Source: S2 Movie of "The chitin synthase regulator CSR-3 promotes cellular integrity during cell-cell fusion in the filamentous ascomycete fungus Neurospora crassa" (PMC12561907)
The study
The authors use gene deletion, GFP tagging and live imaging to ask what CSR-3, a predicted regulator of chitin-making enzymes, does in cell fusion, growth and the response to cell wall stress.

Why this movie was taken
It belongs to the tests with compounds that attack the cell surface. Conidia (asexual spores) were germinated for about 3 h in liquid medium, then given lysing enzyme, a commercial Trichoderma mix with cellulase, glucanase, protease and chitinase activity. The caption says it was added at minute 1. Strain SH_125 lacks the native csr-3 gene and makes GFP-CSR-3 from the ccg-1 promoter. Top: transmitted light (DIC in the caption). Bottom: GFP fluorescence of the same field, in grey, showing where GFP-CSR-3 is. One picture every 60 s; printed clock 0 to 37 min. Scale bar 10 µm. Any asterisks or letters are authors' marks.

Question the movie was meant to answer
Does the distribution of GFP-CSR-3 in germlings change over time after lysing enzyme is added, and if so where and when, and what happens to the cells?

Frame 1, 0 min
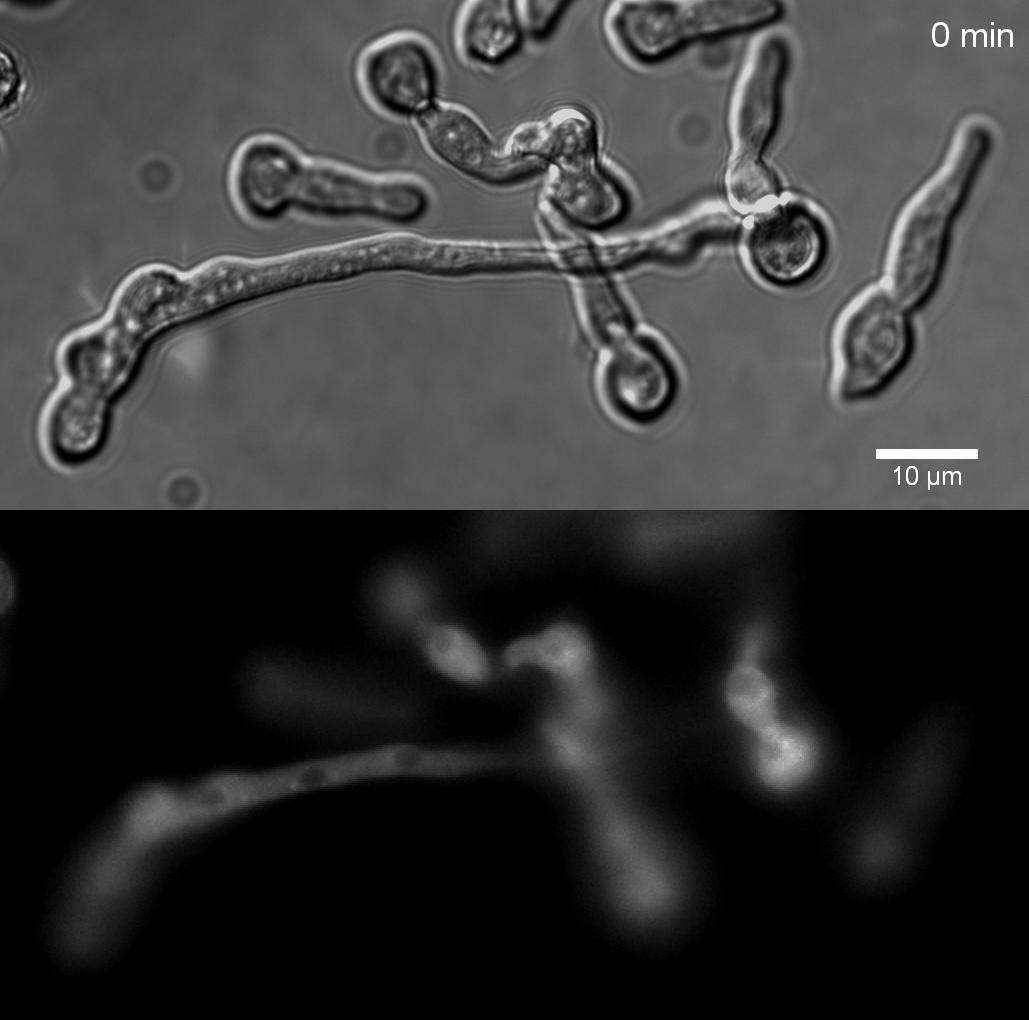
These are Neurospora germlings: conidia that have each pushed out a germ tube, several of them crossing or touching neighbours. Each cell is held against its turgor by a wall of glucans, chitin and glycoproteins. In fungi generally, chitin is spun out across the plasma membrane by chitin synthases, and regulators related to yeast Chs4/Skt5 help to activate or position these enzymes there. CSR-3 is predicted to be such a regulator, so where it sits may indicate where chitin synthesis is being promoted. The lysing enzyme will digest wall polymers from outside, testing whether the cell sends CSR-3 to the weakened surface.

Before that challenge, GFP-CSR-3 is mostly a cytosolic pool. It fills spore bodies and germ tubes evenly, with no rim along the plasma membrane and no clear concentration at tips or contact sites. Round darker areas along the long germ tube mark organelles that exclude the protein, probably nuclei or vacuoles. Cells differ in brightness, partly because some lie out of focus, which could also hide a thin membrane signal; the ccg-1 promoter may also enlarge the soluble pool. The germlings look intact, with smooth outlines and granular cytoplasm, so this is the unstressed baseline.

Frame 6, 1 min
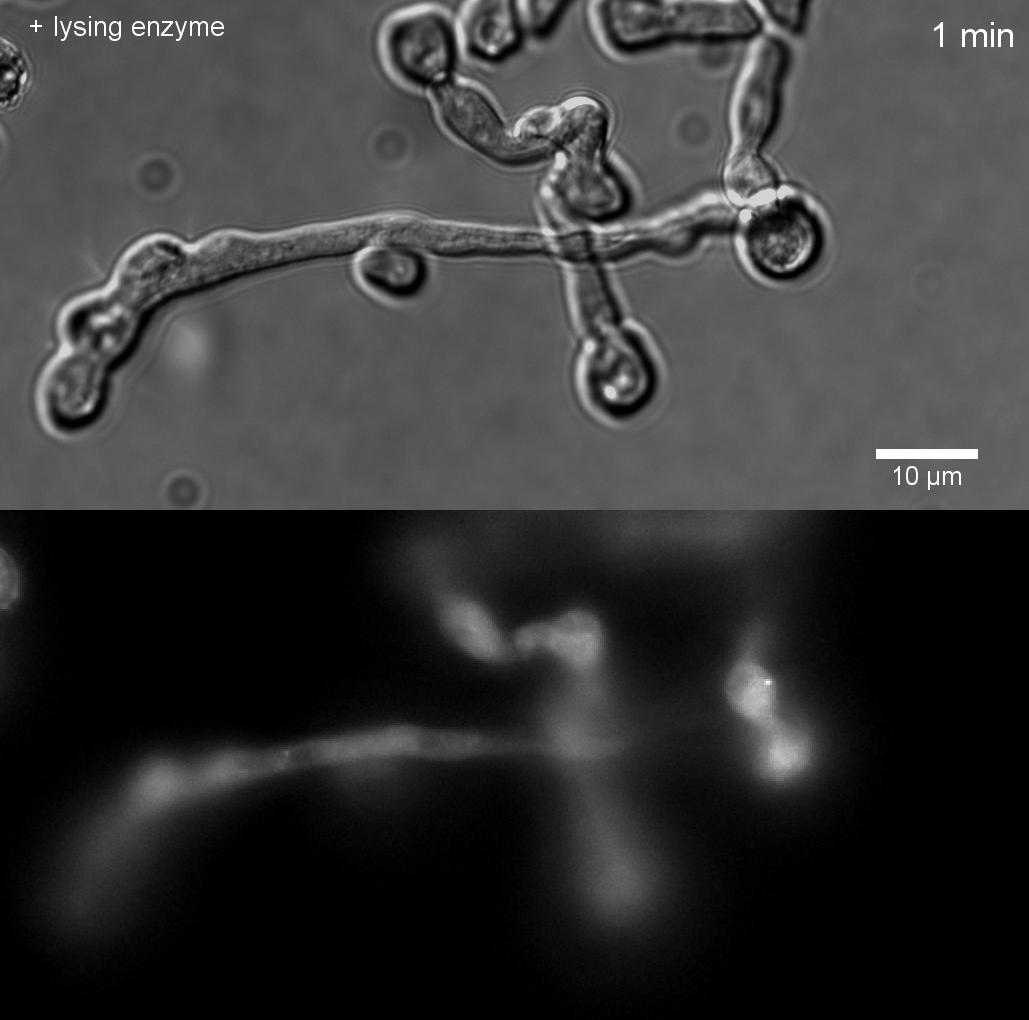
GFP-CSR-3 remains mainly a cytosolic pool as the lysing enzyme arrives. It still fills the germ tubes and spore bodies with no continuous rim at the plasma membrane, so there is no general move to the surface yet. The enzymes have had at most about a minute to work, and every germling still in view keeps its outline, so the walls still hold turgor.

A tiny bright point of GFP-CSR-3 has appeared at the outer edge of the small cell that adjoins the round spore, and a fainter one lies inside the long germ tube. These are probably not a reaction to the enzyme: fusing germlings of the same strain, imaged without it, also carry one or two single points that move about the cell (the paper's S1 movie). They may be vesicles or small clusters, and the changed focus may have brought them into view. The dark organelle outlines in the long tube have also changed, through movement or focus.

Two separate germlings have gone and a new cell lies beside the long tube, probably moved by liquid flow during the addition. The touching germlings largely stayed together, which fits adhesion but does not show fusion.

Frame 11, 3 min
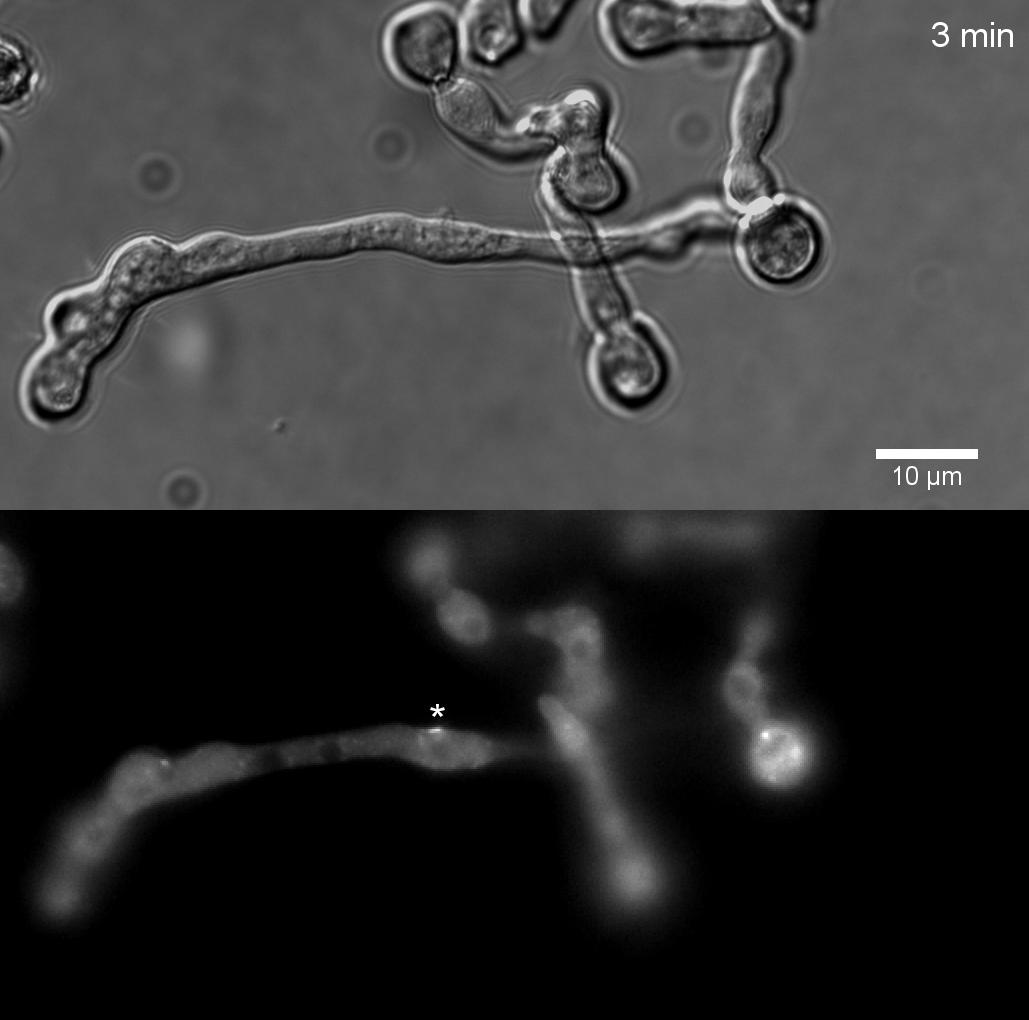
The long germ tube now concentrates GFP-CSR-3 in one short, bright patch flat against its upper edge, at the authors' asterisk. The patch was absent at 2 min, so it formed within a minute, too fast for much new synthesis; existing protein was probably recruited from the cytosolic pool. In transmitted light, a small tuft of material sits just outside the cell at this site. It too was absent at 2 min, and the tube now looks slightly wider there. I suspect the enzymes have thinned or pierced the wall, letting a little content out, and that CSR-3 has gone to the membrane beneath to support local chitin repair. Attached debris could look like this tuft, but its arrival in the same minute as the patch argues for a leak. The tube still keeps its shape and most of its GFP, so any leak is small.

The point in the small cell beside the round spore persisted to 2 min and is not visible now; the round spore shows bright points near their contact. Such points also occur in this strain without enzyme, so they need not belong to the response. Focus has shifted, so the newly visible vacuole-like gaps need not be stress changes.

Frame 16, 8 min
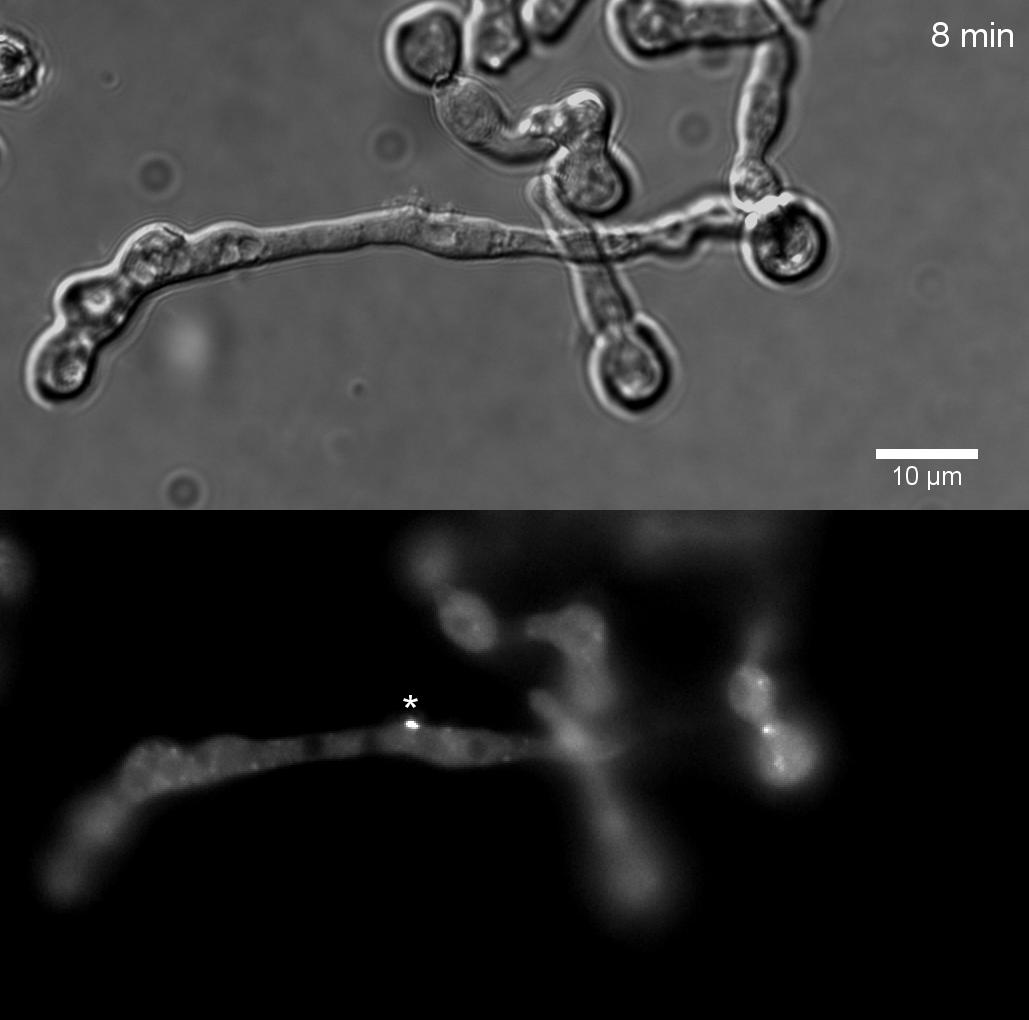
The long germling recruits CSR-3 to a second surface site while it releases it from the first. A second GFP-CSR-3 patch appeared nearly 4 µm from the first at 5 min, on the side toward the tube's far, bulging end. Both coexisted until 7 min, so the first did not simply slide along. The first weakened from 7 min and is only a faint trace at 8, after about five minutes, while the second is now the brightest spot in the field. A separate small tuft rose outside the wall over the new patch in the same minute that the patch formed, and the first tuft stayed at the first site. Two sites that each gained a tuft and a patch together make passive debris less likely. I suspect a second breach has opened: CSR-3 leaves a site once it is sealed or its signal ends, and gathers at the next.

The small cell holds a point at its outer edge again, and the round spore holds one near their contact, but no expelled material lies at either. They may be the mobile points seen in this strain without enzyme, so a response outside the long germling is not shown. Rounded, vacuole-like compartments now stand out in the long germling's bulging end and the round spore, which suggests stress, though focus contributes. The germlings remain intact, and their cytosolic GFP-CSR-3 is only modestly dimmer, possibly through bleaching.

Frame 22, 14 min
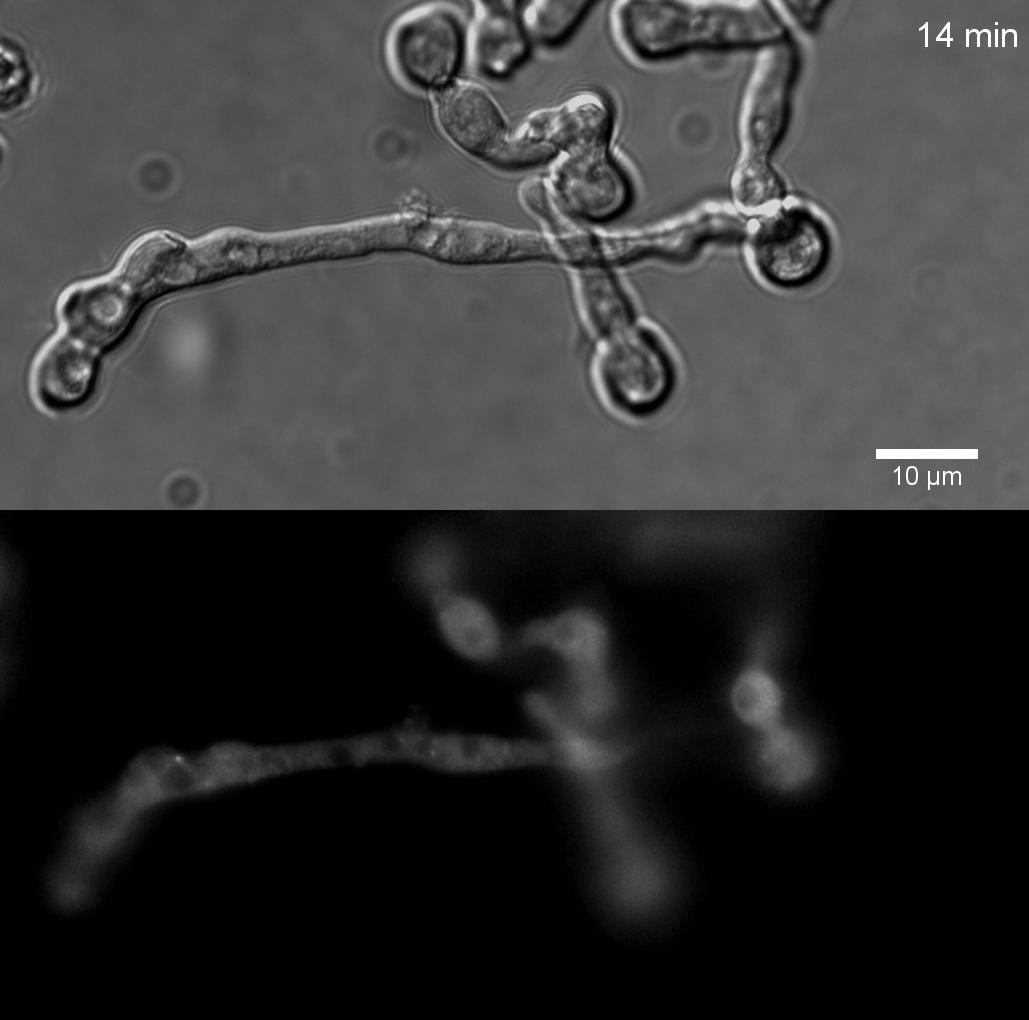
The long germling leaks more strongly at its second site and then ends the response there. Between 8 and 9 min the small tuft over the second patch grew into a loose clump about 4 µm wide, and the GFP-CSR-3 patch beneath it widened at the same time, so recruitment seems to follow the size of the leak. The patch stayed bright through 10 min, shrank to a small point at 11, and left only a trace at 12, giving it a life of about seven minutes, slightly longer than the first. The surrounding cytosolic pool changed little, so release from the membrane or dispersal fits better than bleaching. The clump stopped growing after 10 min, the tube has kept its shape, and no third patch has formed, so the site has probably been sealed, though wall repair itself is not visible.

The clump carries faint GFP outside the cell, which supports leaked cytoplasm or membrane carrying CSR-3 rather than passive debris. From 9 min a vacuole-like compartment lies directly under the site; it might help plug the hole, or simply have been drawn there by outflow.

In the bulging end, several vacuole-like compartments gave way to an elongated one at 10 min and a single larger one at 11, probably by fusion. It still excludes GFP-CSR-3. The small cell and round spore have lost their bright points, which may be ordinary movement.

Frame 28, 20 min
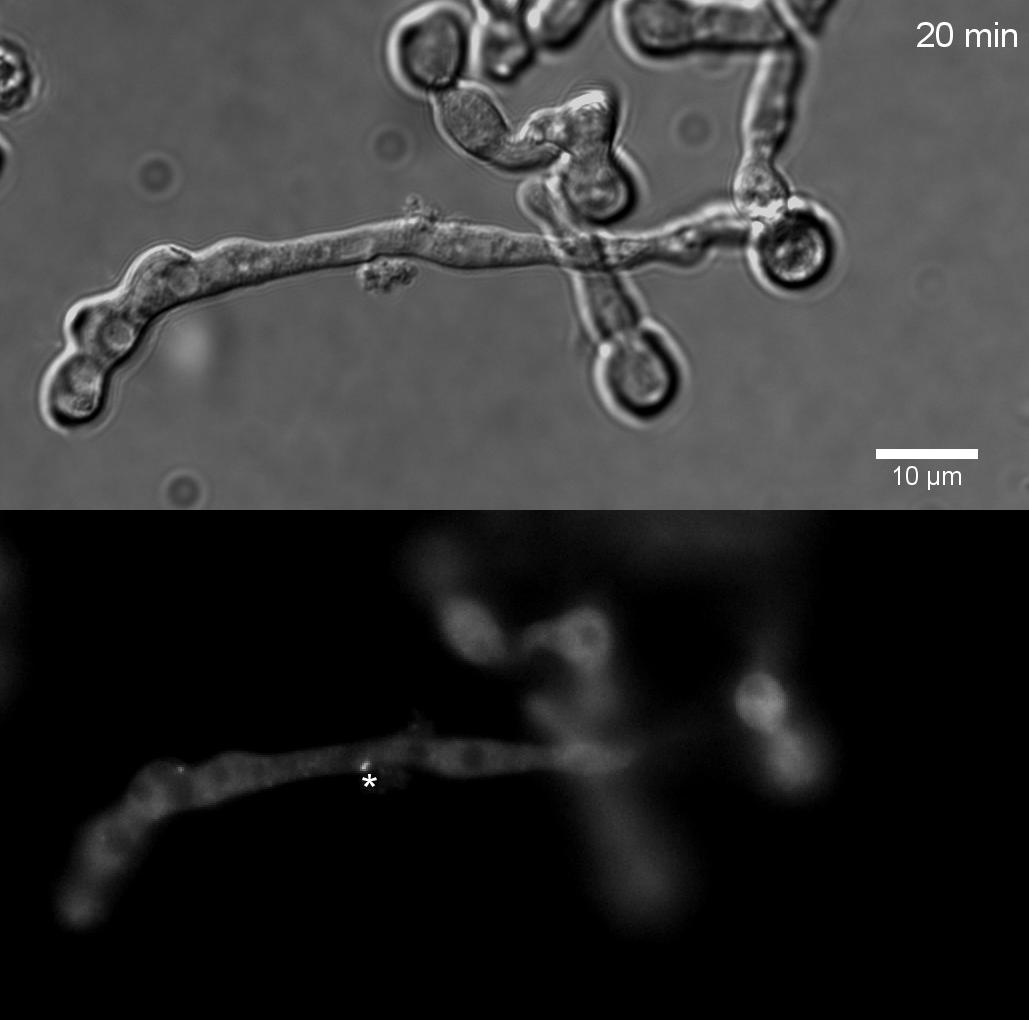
The long germling appears to have leaked at a new place and answered with a third GFP-CSR-3 patch. Between 14 and 15 min, a clump about 6 µm wide appeared outside the opposite side of the tube, and a bright patch formed at the tube's edge beside it. Their near-simultaneous appearance, as at the two earlier sites, strengthens the case for a wall breach followed by rapid recruitment from the cytosol, though one-minute sampling cannot show which came first. The clump carries faint GFP from the start, as expected of expelled cytoplasm, and does not grow afterwards, so the leak was probably plugged within about a minute.

The patch dims by 17 min, brightens at 18 and is small but still bright at 20, suggesting renewed recruitment, although focus could contribute. At 15 min an elongated vacuole-like compartment also lies against the wall inside the breach, as one did under the second site, so vacuoles may be pushed or drawn toward leaks; whether they help plug them is a guess. The rounded compartments elsewhere along the tube are less distinct by 20. The tube keeps its shape and most cytosolic GFP-CSR-3. The other germlings show no comparable patch, so recruitment remains local rather than a general move to the surface.

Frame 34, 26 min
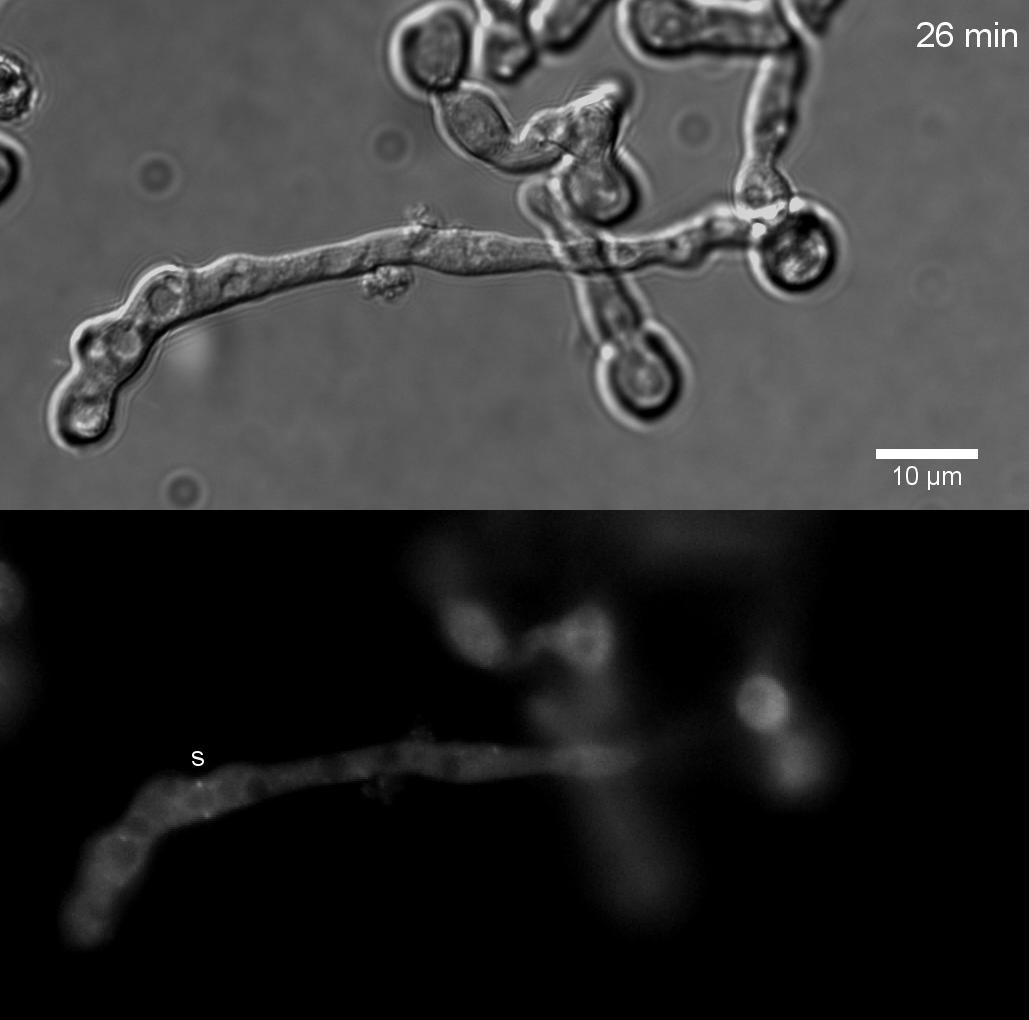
The long germling finishes its third surface response and now places GFP-CSR-3 in a different pattern, probably at a forming septum. The patch beside the larger clump dimmed at 21 min, brightened once more at 22 and was gone by 23, after about eight minutes. The clump did not grow, so that breach has probably stayed plugged.

From 23 min, two small GFP-CSR-3 points lie at opposite edges of the tube near its bulging end, at the authors' "s". They sit about 3.7 µm apart at 24 min and 3.1 µm at 26. A ring around the tube would look like this from the side, and the shrinking distance suggests that it is beginning to close. No expelled material lies there, unlike at the earlier patches. In yeast, the related Chs4 anchors chitin synthase at the bud neck (PMC9603707), and in Neurospora hyphae chitin synthase CHS-1 gathers at the septal ring about two minutes before ingrowth (PMC4011870), so a septal role is plausible. No cross-wall shows in transmitted light yet, and two separate vesicles or small repair patches remain possible.

Whether this is ordinary septation or walls off the stressed, vacuolated end cannot be told. The branched cell is meanwhile pushing out a narrow bulge, so growth continues beside the repair. The germlings remain intact.

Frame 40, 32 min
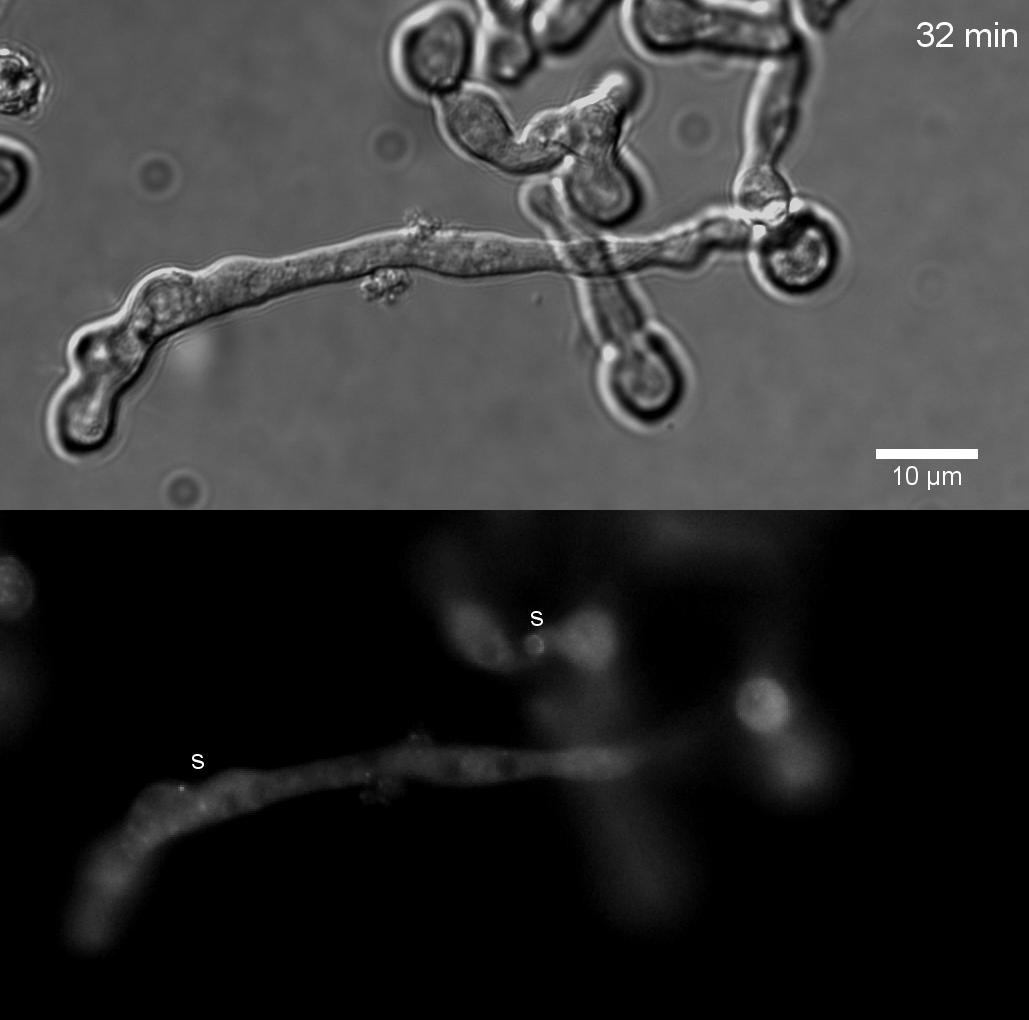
The long germling is probably closing a septum, with CSR-3 riding inward on its growing edge. The two opposing GFP-CSR-3 points draw steadily together, from about 3 µm apart at 26 min to 2.2 µm at 28 and 1 µm at 30, and merge into one central spot at 31 that is weak by 32. This is what a ring seen from the side does as it constricts. Closure over roughly six to seven minutes is close to the five and a half minutes reported for ingrowth in Neurospora hyphae, where chitin synthase also follows the inner edge (PMC4011870). No cross-wall is clear in transmitted light yet, so closure is read from CSR-3 alone.

A separate GFP-CSR-3 point appears from 29 to 30 min at the tube's upper edge, about 2 µm toward the bulging end, while the closing pair is still present. It is not part of the ring, and no material is expelled beside it.

In the narrow neck between the oval body and the branched cell, GFP-CSR-3 began to gather at 31 min and forms a ring about 2 µm across at 32. A septal ring seen obliquely is likely. This strain also gathers CSR-3 at fusion contacts, where the signal widens (the paper's S1 movie), so what the ring does next matters.

The large vacuole in the bulging end still excludes GFP-CSR-3, though altered focus makes it look granular. The leaked clumps have not grown, and the branched cell's outgrowth keeps lengthening.

